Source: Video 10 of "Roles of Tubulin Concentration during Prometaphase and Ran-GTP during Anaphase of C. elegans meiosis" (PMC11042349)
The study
The authors ask how spindles form near chromosomes in C. elegans oocytes, which lack centrosomes. They test the Ran pathway and also follow how soluble tubulin and proteins of similar size are distributed between the nuclear or spindle region and the cytoplasm.

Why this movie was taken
Most of the work is on meiosis; this movie follows the same probes in early mitosis, from pronuclear meeting through the 4-cell stage. No drug or depletion is mentioned. Green is GFP::GCN4-pLI, a four-part GFP about the size of a tubulin dimer, designed not to bind tubulin-specific sites. Magenta is HALO::ER, marking the endoplasmic reticulum. Red is mCherry::histone, marking chromatin and nuclei. Layout: green top left, magenta top right, red bottom left, merge bottom right. Time-lapse movies were made on a spinning disk confocal with worms anaesthetised. The frames shown have no clock or scale bar; the frame interval for this movie is not stated (30 s is given for meiosis movies).

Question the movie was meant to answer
Does the distribution of the tetrameric GFP change during mitotic divisions, and how does it relate to the arrangement of the ER?

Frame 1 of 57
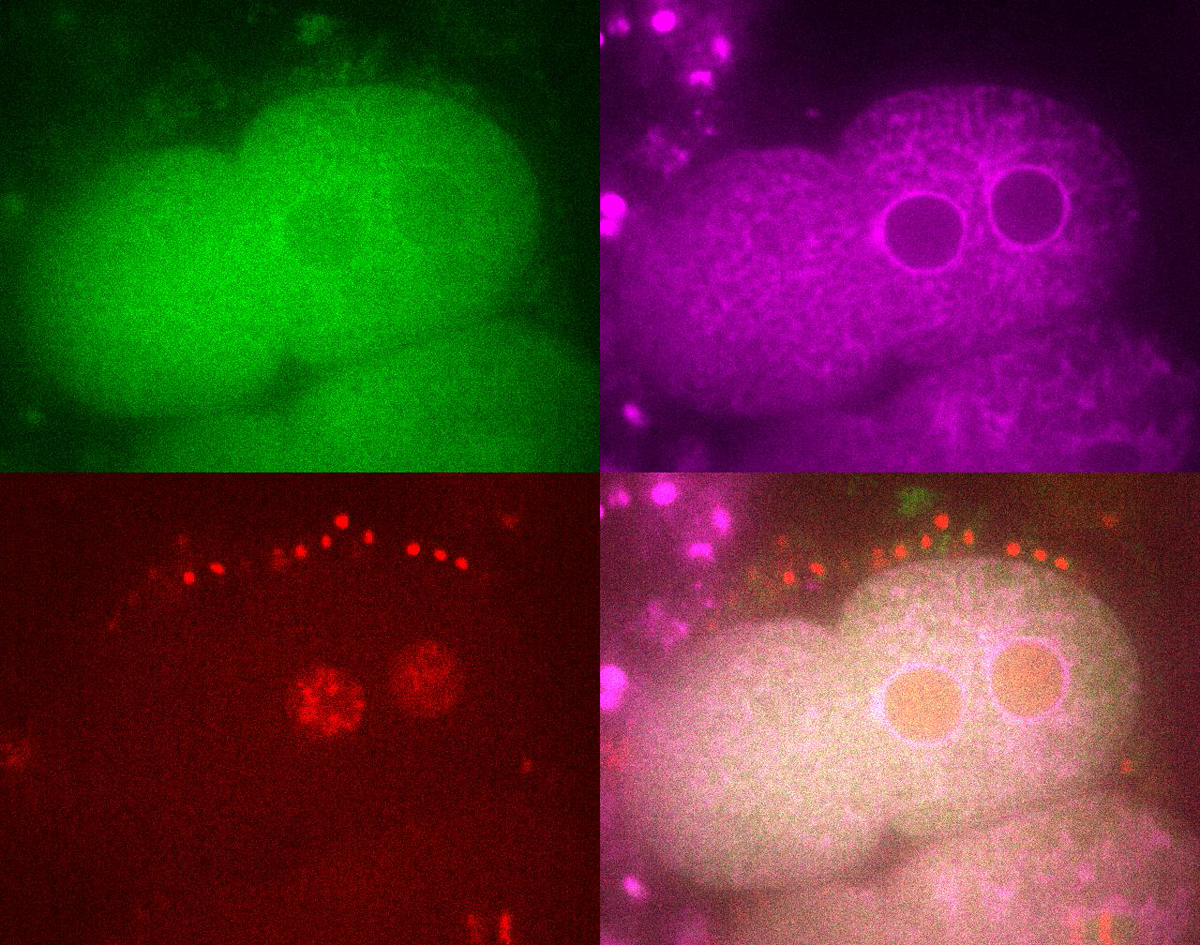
This is a one-cell *C. elegans* embryo in the uterus, with part of a neighbouring embryo beside it. The egg and sperm each contribute a pronucleus, enclosed by a nuclear envelope continuous with the ER. Sperm-derived centrosomes normally organise microtubules that bring the pronuclei together and then build the mitotic spindle, unlike the acentrosomal oocyte spindle. In other work on this embryo, the envelope opens only partly at first, and ER membranes surround the spindle. GFP::GCN4-pLI, at over 100 kDa, should cross intact nuclear pores poorly, so it tests whether soluble proteins of tubulin-dimer size redistribute once that barrier changes, and whether ER arrangement shapes where they go.

The embryo is now nearing pronuclear meeting. Both pronuclei lie in the same half, close but still separate, which makes that end probably posterior; the indentation around the cell is probably the pseudocleavage furrow. Continuous HALO::ER rims indicate closed envelopes, while the remaining ER forms a fine network through the cytoplasm. Clumpy histone signal suggests that chromosomes are condensing in prophase. Tetrameric GFP is lower in the pronuclei than in the cytoplasm, more clearly in the one nearer the furrow, consistent with exclusion. The compact histone dots alongside the embryo are probably sperm nuclei.

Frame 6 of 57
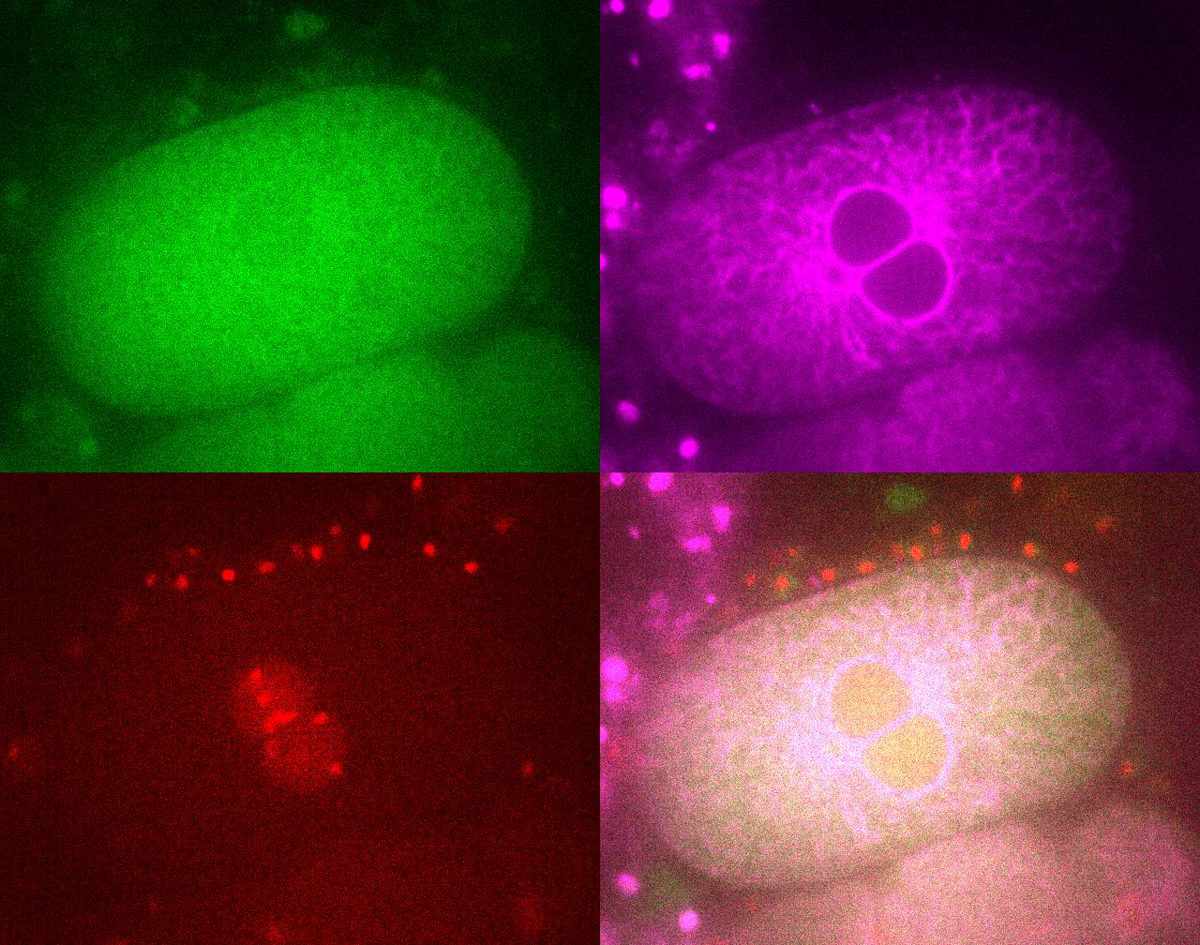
The two pronuclei have met and flattened against each other, and the joined pair has moved to the cell centre while rotating. The ER now gathers into two radial foci at either end of their junction, marking the probable centrosomal asters. The axis through these foci starts across the embryo and ends nearly along its length, ready for a lengthwise spindle. In other work, dynein pulling on astral microtubules drives this centration and rotation. The furrow relaxed early in the interval, supporting pseudocleavage.

The nuclear barrier is probably starting to leak, but has not failed. Tetrameric GFP was still 3-8% depleted in the pronuclei midway, and that contrast fades during rotation until both lie within about 4% of the cytoplasm. Free histone, however, still fills both pronuclei. Other work on this zygote takes loss of that pool as the sign of permeabilisation, and finds that pores come apart in steps (PMC10355831), so partial pore disassembly or small gaps could admit GFP first. The HALO::ER rims remain in focus and look continuous, so a focus shift is unlikely. Histone has resolved into brighter, compact chromosomes within the haze, consistent with late prophase. GFP has equalised, without clear enrichment so far.

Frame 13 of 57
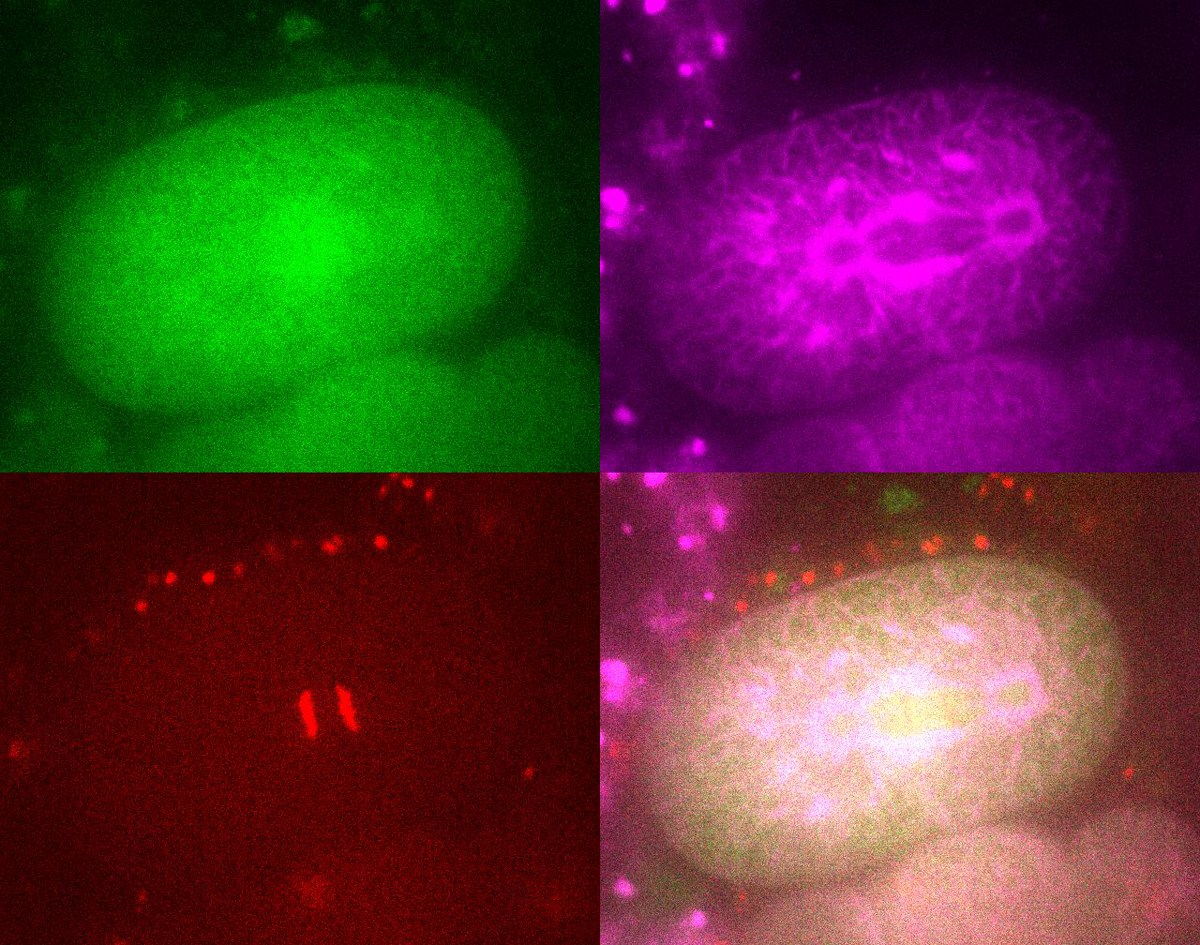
The embryo has gone from prometaphase through metaphase into anaphase. Tetrameric GFP now exceeds its cytoplasmic level inside the former pronuclei. This enrichment, at least 10%, appears before the metaphase plate, while both ER rims still look closed and the soluble histone haze fades, supporting barrier loss by leaky pores or small gaps. GFP then stays concentrated in the ER-bounded spindle region. Because free diffusion alone would only equalise it, the ER envelope probably excludes yolk, mitochondria and other bulky organelles, leaving more fluid volume for soluble proteins; active retention or weak binding remains possible.

The chromosomes congress into one plate, and the membranes between the pronuclei persist as a bar until a gap opens around metaphase, joining the two compartments. Sister chromatids then separate quickly into two parallel plates. HALO::ER still ensheathes the elongating spindle and rings its poles, while ER patches brighten in the cytoplasm. One pole has moved much farther toward its end, probably posterior, fitting stronger cortical dynein pulling known there. The ER-poor centre of this pole now also holds more GFP than the cytoplasm around it, so enrichment is not confined to the former nuclear space.

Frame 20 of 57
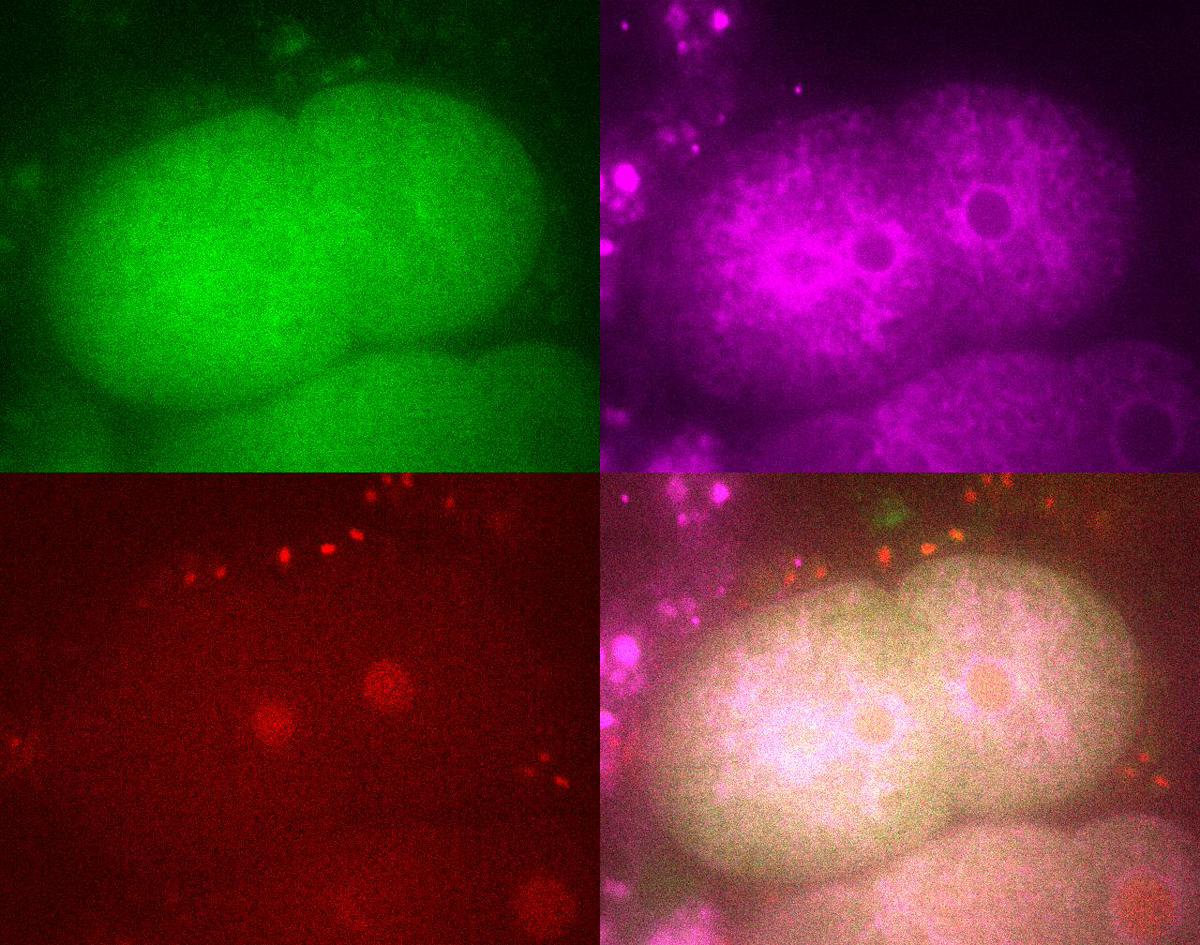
The embryo has passed through late anaphase and telophase and is cleaving into its first two cells, while each daughter rebuilds a nucleus. The chromatid plates separate further and, as the furrow starts to cut in, HALO::ER outlines narrow, lens-shaped compartments around them, so new envelopes form tightly on chromatin. These then swell and round up as histone loosens into a haze, fitting decondensation and nuclear import. They already hold about 5% less tetrameric GFP than the cytoplasm, so envelopes that assemble against chromatin probably leave little of the probe inside.

The enrichment between the separating chromatids fades as the ER-bounded space collapses and membranes crowd the midzone, supporting a link to an ER-enclosed spindle volume. GFP instead persists at the ER-ringed posterior pole, about 10% above its surroundings. There it spreads into a band alongside the nucleus as the ring opens, then weakens. The shape fits the flattening of the posterior centrosome known in telophase (PMC13643532). The ER ring may keep organelles out of the pole, or centrosomal material may retain the probe.

The furrow lies off-centre, leaving the smaller cell on the side of the farther-travelling pole, supporting its identity as posterior P1, with AB anterior. Complete separation is not yet visible.

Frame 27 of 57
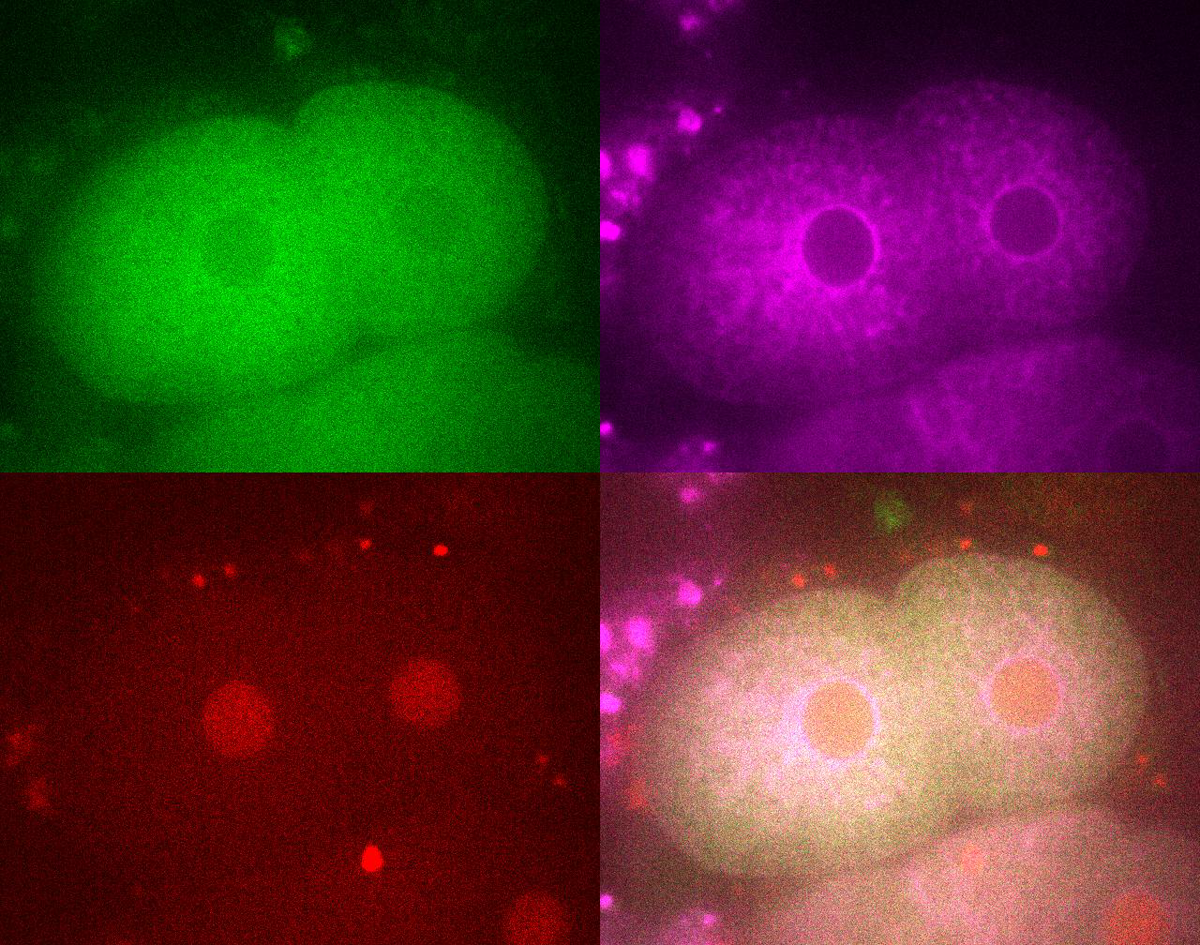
Both daughters are in interphase, and their nuclei keep tetrameric GFP out, as expected for sealed envelopes. The deficit deepens in AB from about 4% to 12%, while in P1 it stays near 6-7%, and smooth, closed HALO::ER rims sharpen around both nuclei. The nuclei widen about 1.5-fold, roughly tripling in volume if spherical. Nuclear growth here depends on import through pores (PMC9296133), so GFP trapped at reassembly could be diluted and not replaced; P1's steady level shows that dilution is not the whole account, and export or removal cannot be ruled out. The even histone haze shows decondensed chromatin, fitting the S phase known here.

In AB, the dense ER patch on the side away from P1 marks the probable centrosomal aster. GFP is modestly brighter there too, then evens out as the patch disperses. The nucleus moves toward it and the cell centre, and P1's nucleus also moves away from the division plane. In other work, dynein on the envelope draws nuclei to centrosomes. Abundant ER beside AB's nucleus therefore does not enrich GFP inside it; an open envelope seems necessary for nuclear enrichment.

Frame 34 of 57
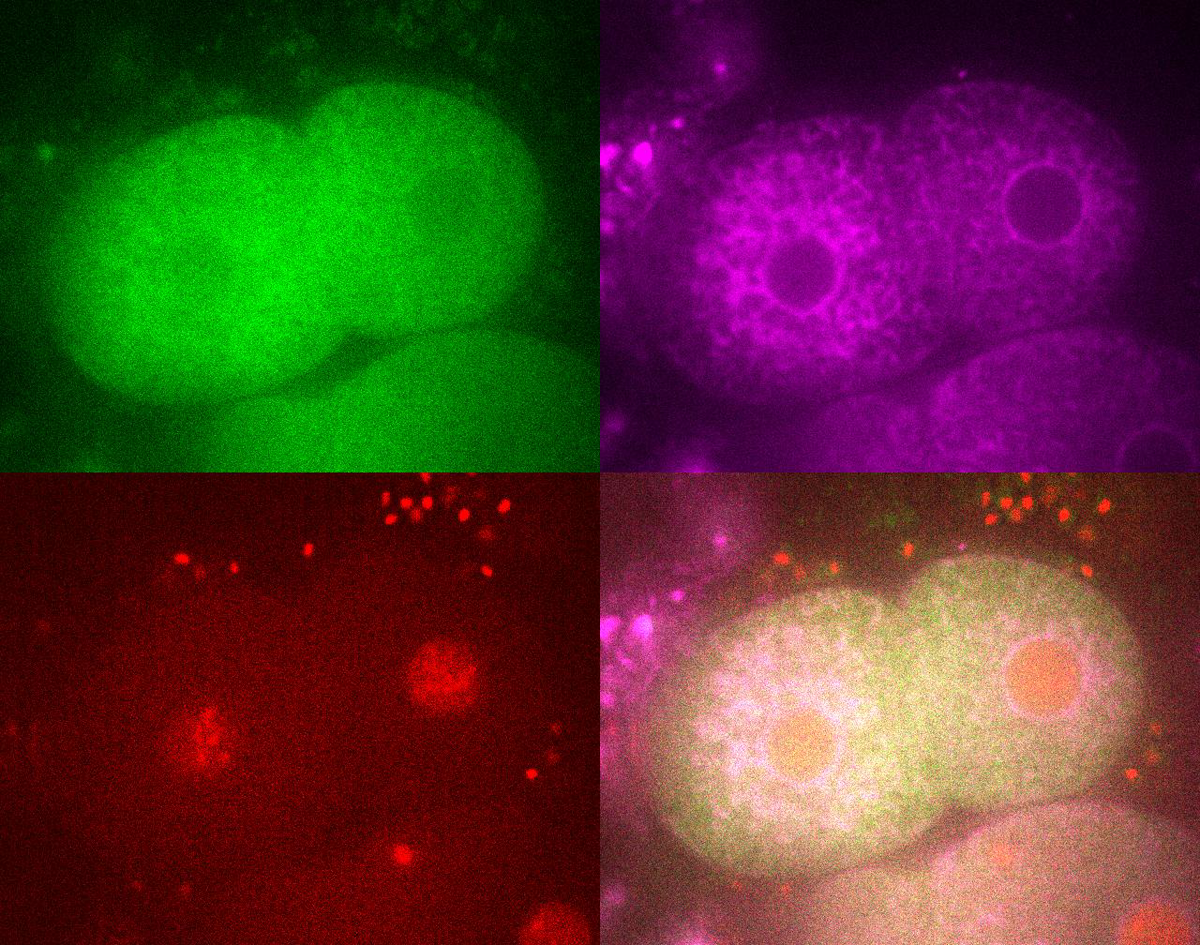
AB is entering mitosis ahead of P1. Its histone haze resolves into clumps, so chromosomes are condensing in prophase, while P1's nucleus is still filled with smooth histone and only now becoming uneven. In other work, AB leads because it inherits more PLK-1, which promotes mitotic entry, and the DNA replication checkpoint delays P1 (PMC7859328).

AB's nuclear barrier still holds for the most part. Its tetrameric GFP deficit persists through early condensation and is only slightly shallower now, about 7% against 11-12% at its deepest, and P1's nucleus excludes GFP to a similar degree (about 9%) within a sharp HALO::ER rim. AB's rim is smaller and hazier over the last two frames because its nucleus has slipped partly out of focus, which by itself would weaken both the GFP contrast and the histone signal. No barrier loss can be read from this interval.

Meanwhile, AB's fine ER coarsens into thick clusters around the nucleus, a mitotic reorganisation probably driven by CDK1; P1's ER stays finer. ER clustering begins while GFP is still excluded, so it alone does not enrich GFP in the nucleus.

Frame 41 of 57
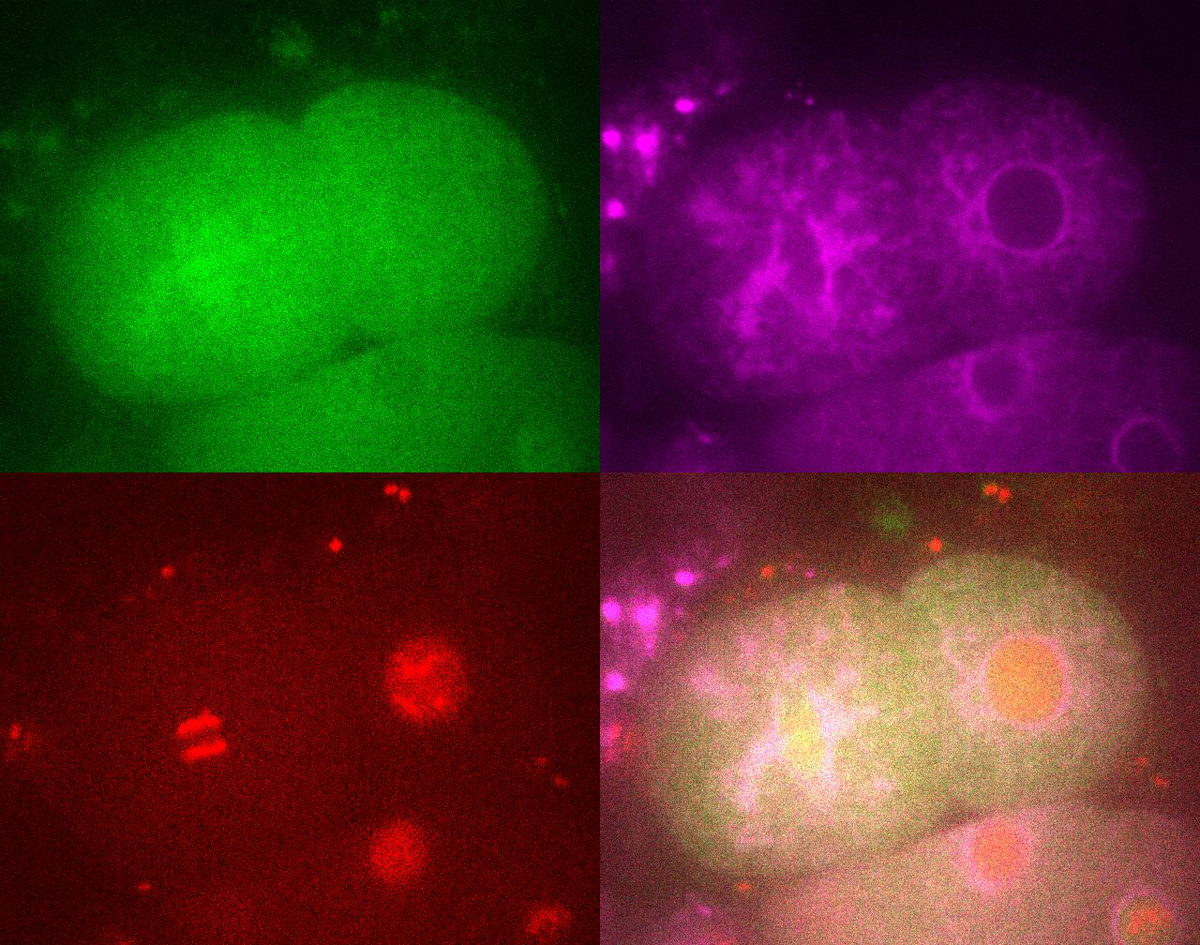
AB has passed from late prophase through metaphase into anaphase, repeating the zygote's GFP cycle. With the nucleus back in sharp focus, tetrameric GFP first rises to the cytoplasmic level while free histone still fills the nucleus. Over the next frames the haze drops from around compact chromosomes and GFP climbs to about 20% above the cytoplasm, inside a HALO::ER rim that still looks closed. With no second pronucleus here, the enrichment cannot depend on pronuclear joining; this fits barrier loss plus exclusion of bulky organelles, though binding remains possible.

As the chromosomes align, the ER-bounded compartment shrinks and becomes angular, with thick ER strands around it, probably drawn by astral microtubules. At anaphase the rim opens into walls flanking two chromatid plates, which separate across the embryo's long axis, while the GFP enrichment becomes weaker and more diffuse.

P1 remains in prophase, its chromatin clumping within a closed rim that is still full of histone. Its GFP deficit closes gradually, reaching the cytoplasmic level by now, which repeats the slow first step seen in AB. ER gathers on the AB-facing side, marking a probable centrosome.

